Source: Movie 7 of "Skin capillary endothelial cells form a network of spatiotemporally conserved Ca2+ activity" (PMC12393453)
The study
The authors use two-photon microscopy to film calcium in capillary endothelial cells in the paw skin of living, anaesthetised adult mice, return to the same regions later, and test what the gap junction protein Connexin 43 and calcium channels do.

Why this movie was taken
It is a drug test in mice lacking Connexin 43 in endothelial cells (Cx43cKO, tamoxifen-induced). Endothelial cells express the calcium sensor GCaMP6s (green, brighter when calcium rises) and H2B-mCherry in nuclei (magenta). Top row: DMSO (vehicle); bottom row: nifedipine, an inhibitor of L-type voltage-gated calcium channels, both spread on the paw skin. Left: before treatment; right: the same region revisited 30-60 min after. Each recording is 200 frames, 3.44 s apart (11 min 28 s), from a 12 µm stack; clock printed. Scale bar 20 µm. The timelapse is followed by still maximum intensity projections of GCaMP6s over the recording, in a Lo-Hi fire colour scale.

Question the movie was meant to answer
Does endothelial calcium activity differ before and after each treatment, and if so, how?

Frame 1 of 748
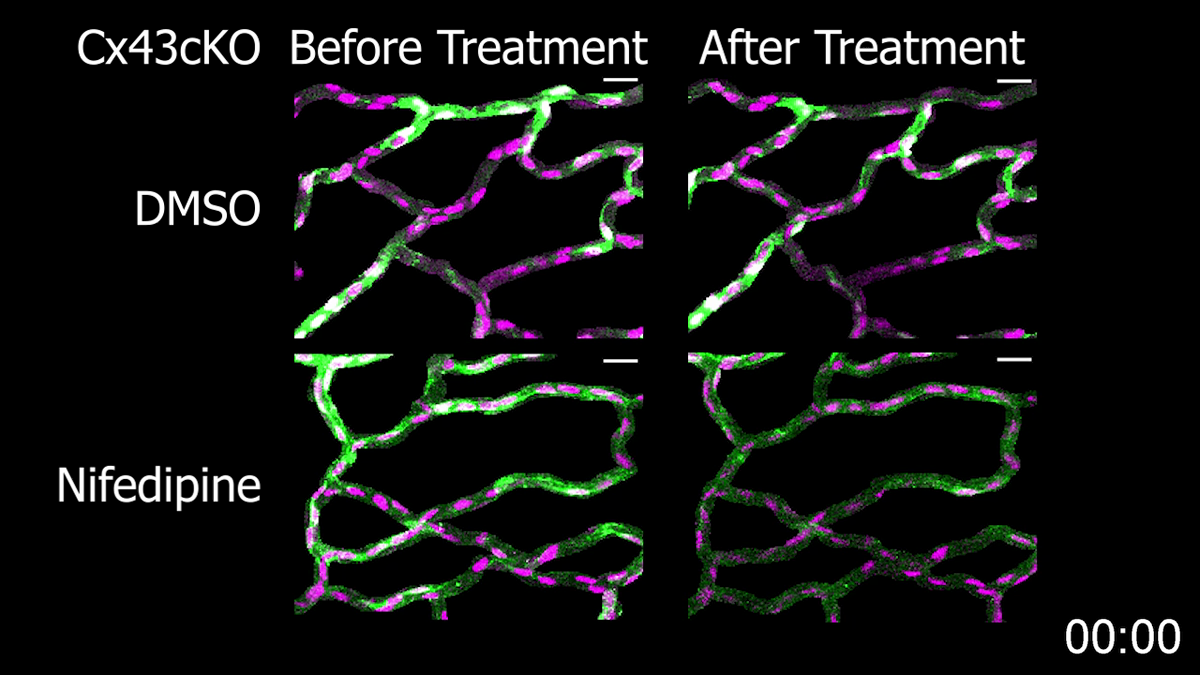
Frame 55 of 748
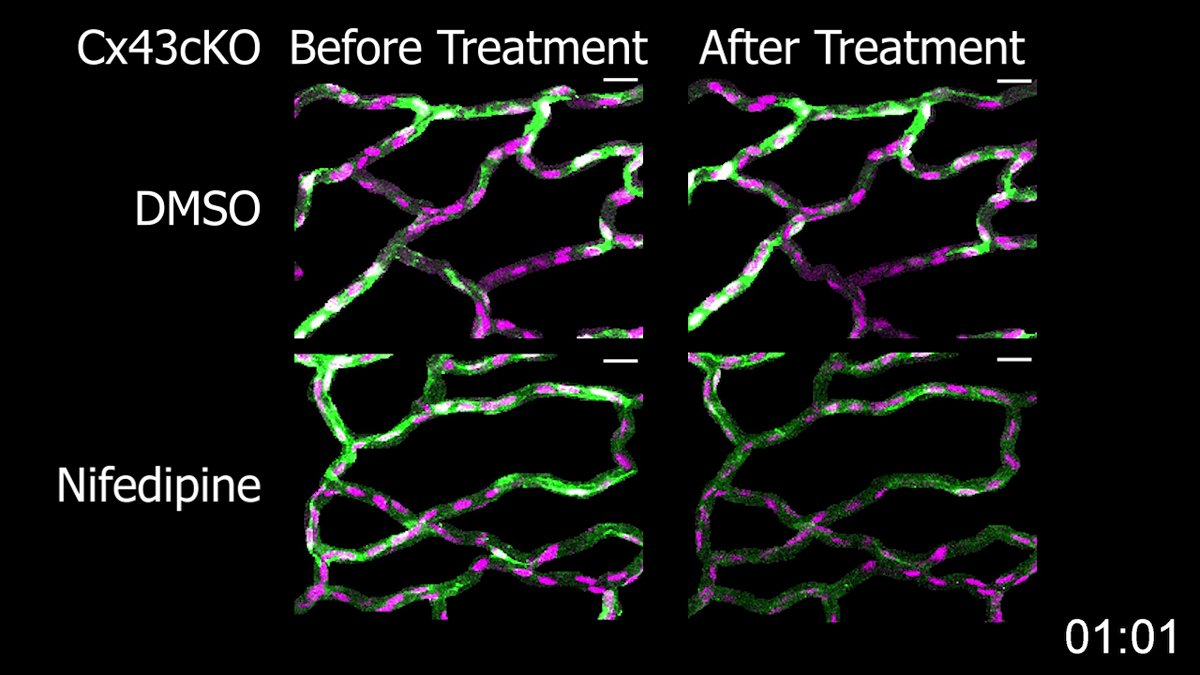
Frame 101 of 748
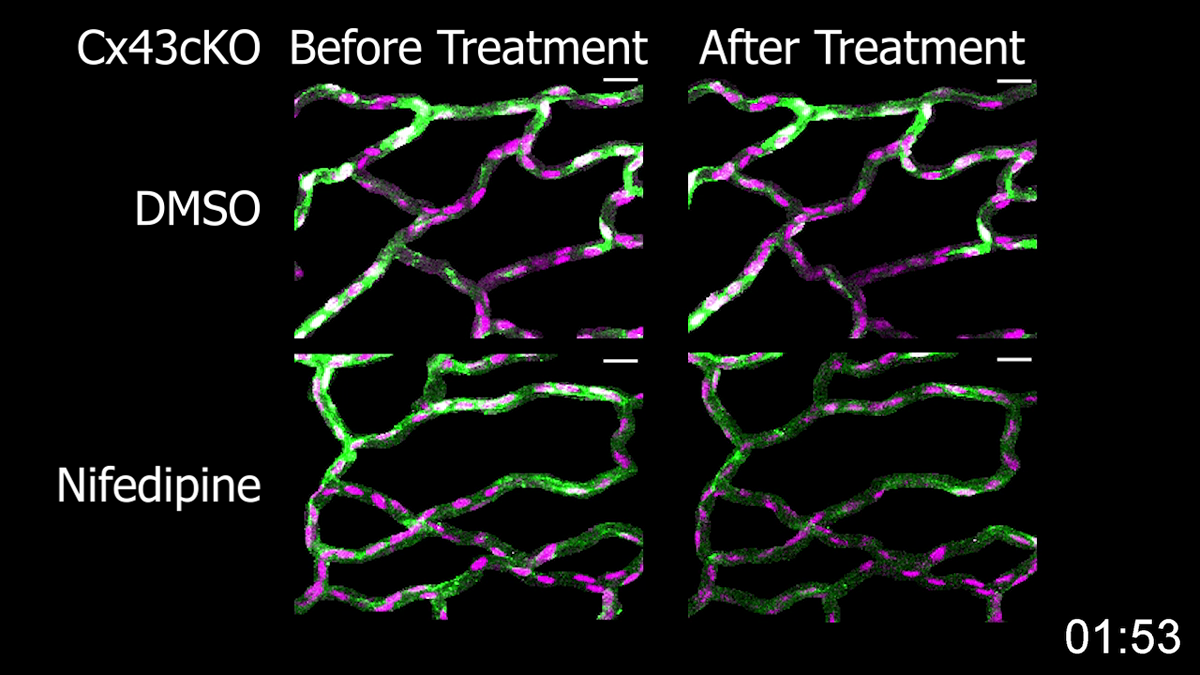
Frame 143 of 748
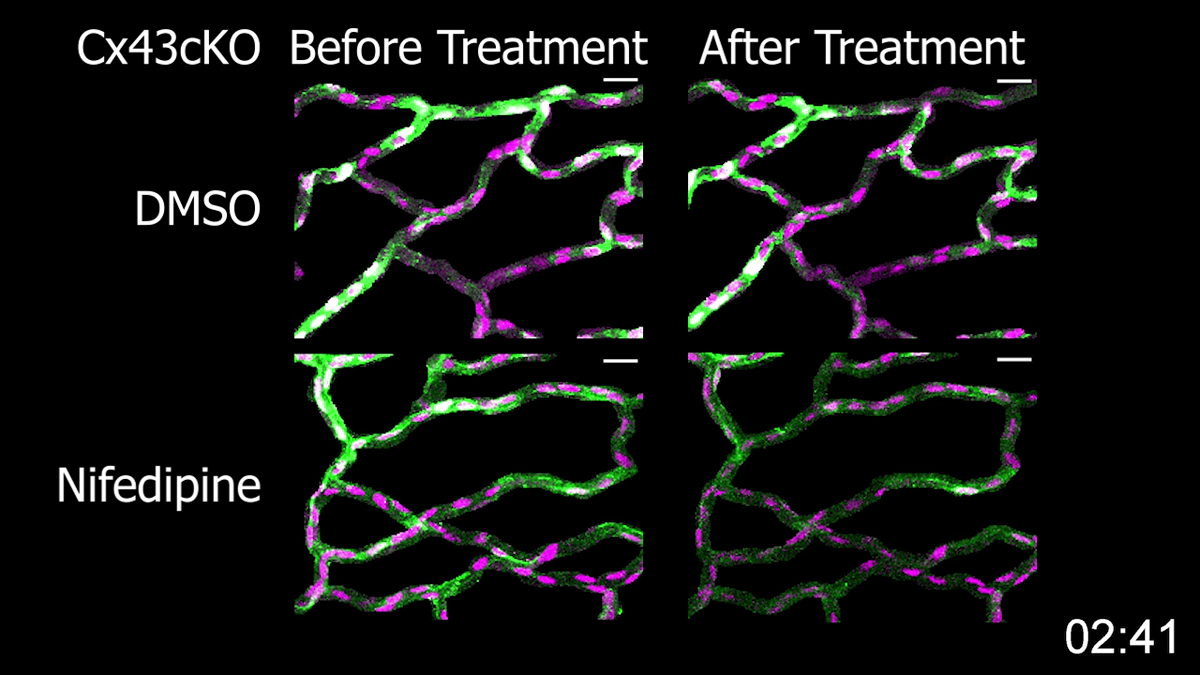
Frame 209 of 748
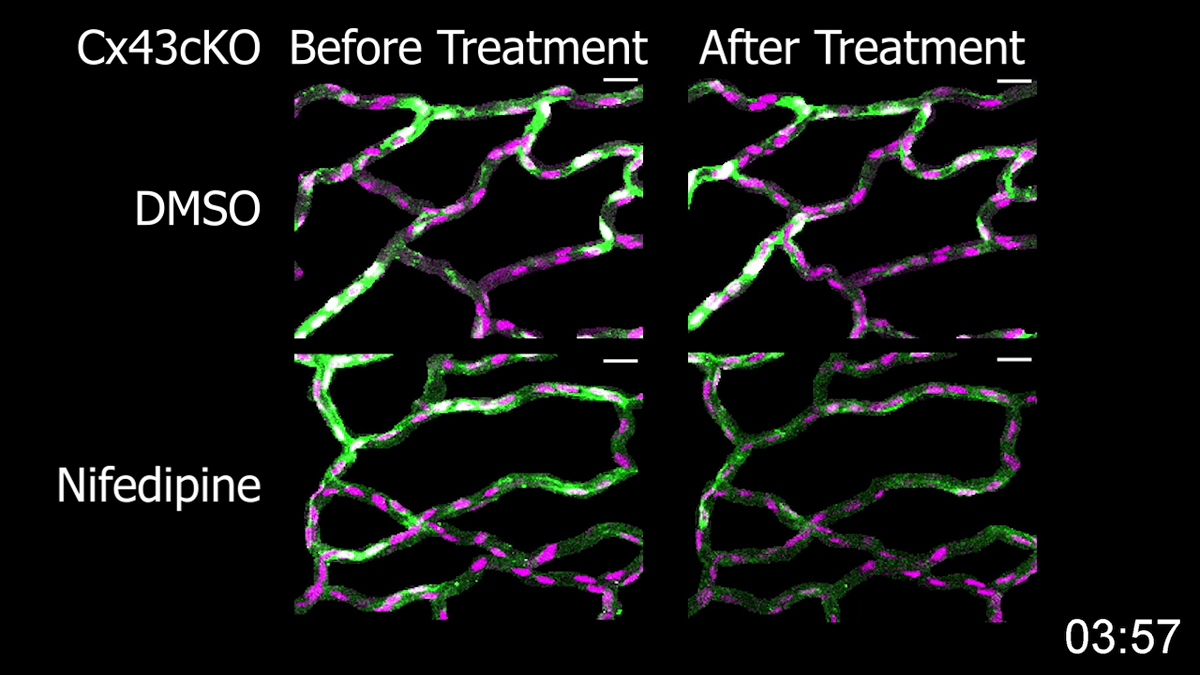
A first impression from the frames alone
Nifedipine session loses the sustained high-calcium state but keeps transients. Seen: before the drug, long stretches stay GCaMP6s-bright for the whole recording. After it almost none do, yet cells still fire in the first minute and up to 11:21. The notes measured positions staying near the bright end falling from about 13% to under 1% (about 3% after correcting for dimmer imaging), while the share of time spent well above each site's own floor was similar (18% versus 16%). Inference: in Cx43-null endothelium, tonic calcium may depend on L-type entry, directly or through contractile cells and flow, while phasic events use ER release or other entry. Caveats: H2B-mCherry nuclei are also dimmer after treatment, and peaks are clipped before it.

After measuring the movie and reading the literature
Nifedipine's lost calcium plateau partly reflects dimmer imaging
After nifedipine, 0 of 15 skin capillary cells lacking Connexin 43 stayed at the bright end of the calcium scale, but the nuclear label dimmed by about the same factor, about 6 of the 15 return once that is corrected, and brief calcium events became fewer rather than being spared.

The question is whether nifedipine strips Cx43-null capillary endothelium of its sustained calcium while leaving brief events intact. The evidence is one region per treatment; the drug's route and the cause of the dimming cannot be tested from it.

The first half is visible. At the paper's own brightness level (170 of 255), 15 of 64 nuclear regions were persistently bright before nifedipine and none after; the vehicle region went from 13 to 12 of 60, although continuous occupancy fell there too, from 7 cells to 2.

That count cannot be taken as biology alone. The H2B-mCherry label, which should not follow calcium, fell to about 0.63, whatever bleed-through correction is used. GCaMP fell to 0.52-0.59 in the three brighter quartiles of cells. Multiplying the before-recording by 0.63 removes all 15 plateau cells. In reverse, brightening the after-recording with matched clipping restores 6 of the 15, with a range of 3 to 12 over the uncertainty in the factor. The ranking and spread of cells barely change. A real but partial plateau loss is the likeliest reading; clipping before treatment may hide some of it.

The second half, spared transients, does not hold. Events continue, but in the 49 cells without a plateau the rate falls from 0.393 to 0.224 per minute, with 27 cells firing less and 11 more, at every threshold tried; vehicle is flat, and simulated dimming does not reproduce the fall. Some measurements go the other way: cells with any event number 39 before and 38 after, an assumed dark offset shrinks the fall, and nifedipine in control mice also lowers events slightly. Former plateau cells fire more afterwards, but so do vehicle cells, and matched clipping removes the gain.

The paper already reports the main effect: duration down 72.8%, frequency 21.5%, active cells 39.0%, with 19.9% of persistent cells retained against 62.9% with vehicle. Fig 3Q shows plateau cells turning to separate events with strong nuclear label, which supports a genuine drug effect elsewhere, as do verapamil and lower doses. L-type transcripts are near absent from these endothelial cells and present in pericytes, and flow is lower with nifedipine, so an indirect route is plausible but inferred. Brain pericyte studies disagree on L-type dependence.

What remains is a caution: persistence scored by a fixed brightness cut is sensitive to session brightness, and this example should be normalised to the nuclear label.

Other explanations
1. Dimming alone, no drug effect in this region. About 20%. For: 15 of 15 plateau cells lost in simulation, unchanged CV and rank order, cells with any event 39 to 38. Against: event rate falls in non-persistent cells (0.393 to 0.224/min) and simulated photon dimming leaves it at 0.39; the paper's other regions and drugs.

2. Selective loss of tonic calcium with phasic signalling spared (first reader). About 7%. For: cells fire throughout; number of cells with any event unchanged; 1.5x-minimum rule nearly unchanged; in the paper duration fell more (72.8%) than frequency (21.5%). Against: event rate fell at every threshold tried; the paper reports lower frequency and 39% fewer active cells; the gain in former plateau cells is also seen with DMSO and vanishes with matched clipping.

3. Ordinary session-to-session change as the whole explanation. About 3%. For: DMSO continuous occupancy fell 7 to 2; control nifedipine events also fell. Against: DMSO kept 12 cells with mean >170 and an unchanged event rate.

Site of action, not tested by the movie: direct endothelial L-type entry is unlikely, as the paper finds CACNA1C and CACNA2D1 near absent in ECs, Cx43cKO ECs included, and present in pericytes. Mural cells or flow are open; flux was 41.2 cells/s with DMSO and 20.8 with nifedipine.

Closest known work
Nearest: PMC12393453 (opened; the source) and PMC13320711 (opened in passages; its PNAS version). Same mice, drug, plateau loss, and duration falling more than frequency. Left as new here: only the methodological point that this example movie dims in both channels. The 'spared transients' part is not supported.
- PMC12491807 (opened in passages): nimodipine in mouse brain reduced amplitude and number of pericyte calcium events; basal fluorescence fell in ensheathing but not thin-strand pericytes. Same drug class, different cell and organ, no Cx43 deletion.
- PMC10164186 (opened in passages): brain mid-capillary pericyte transients largely insensitive to nifedipine plus Z944. Phasic calcium without L-type entry, but in pericytes in slices.
- PMC8861442 (opened in passages; review): endothelial-mural coupling with mural VGCCs downstream.
- PMC11537984 (search abstract only): L-type channels set pericyte tone in vivo.

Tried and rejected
- Green bleed-through as cause of nuclear red dimming: red-on-green slope 0.15-0.19, red ratio 0.62-0.63 for corrections 0 to 0.2.
- Lateral drift or repeated frames.
- Bleaching within a recording: green 104 to 98 before, 63 to 61 after, too small.
- Event drop as a detection artefact of dimming: simulated photon dimming leaves 0.39/min; drop holds with and without noise gate. A dark offset is not excluded as reducing its size.
- Changed gain or display: no clear rescale in this row; other sessions do differ (control nifedipine red 2.7x); indicative only.
- 1.5x-minimum rule on movie pixels: marks nearly all cells active.
- Control DMSO ROIs: only 28 matched, little weight.
- Searches for L-type block sparing endothelial transients: no direct match.

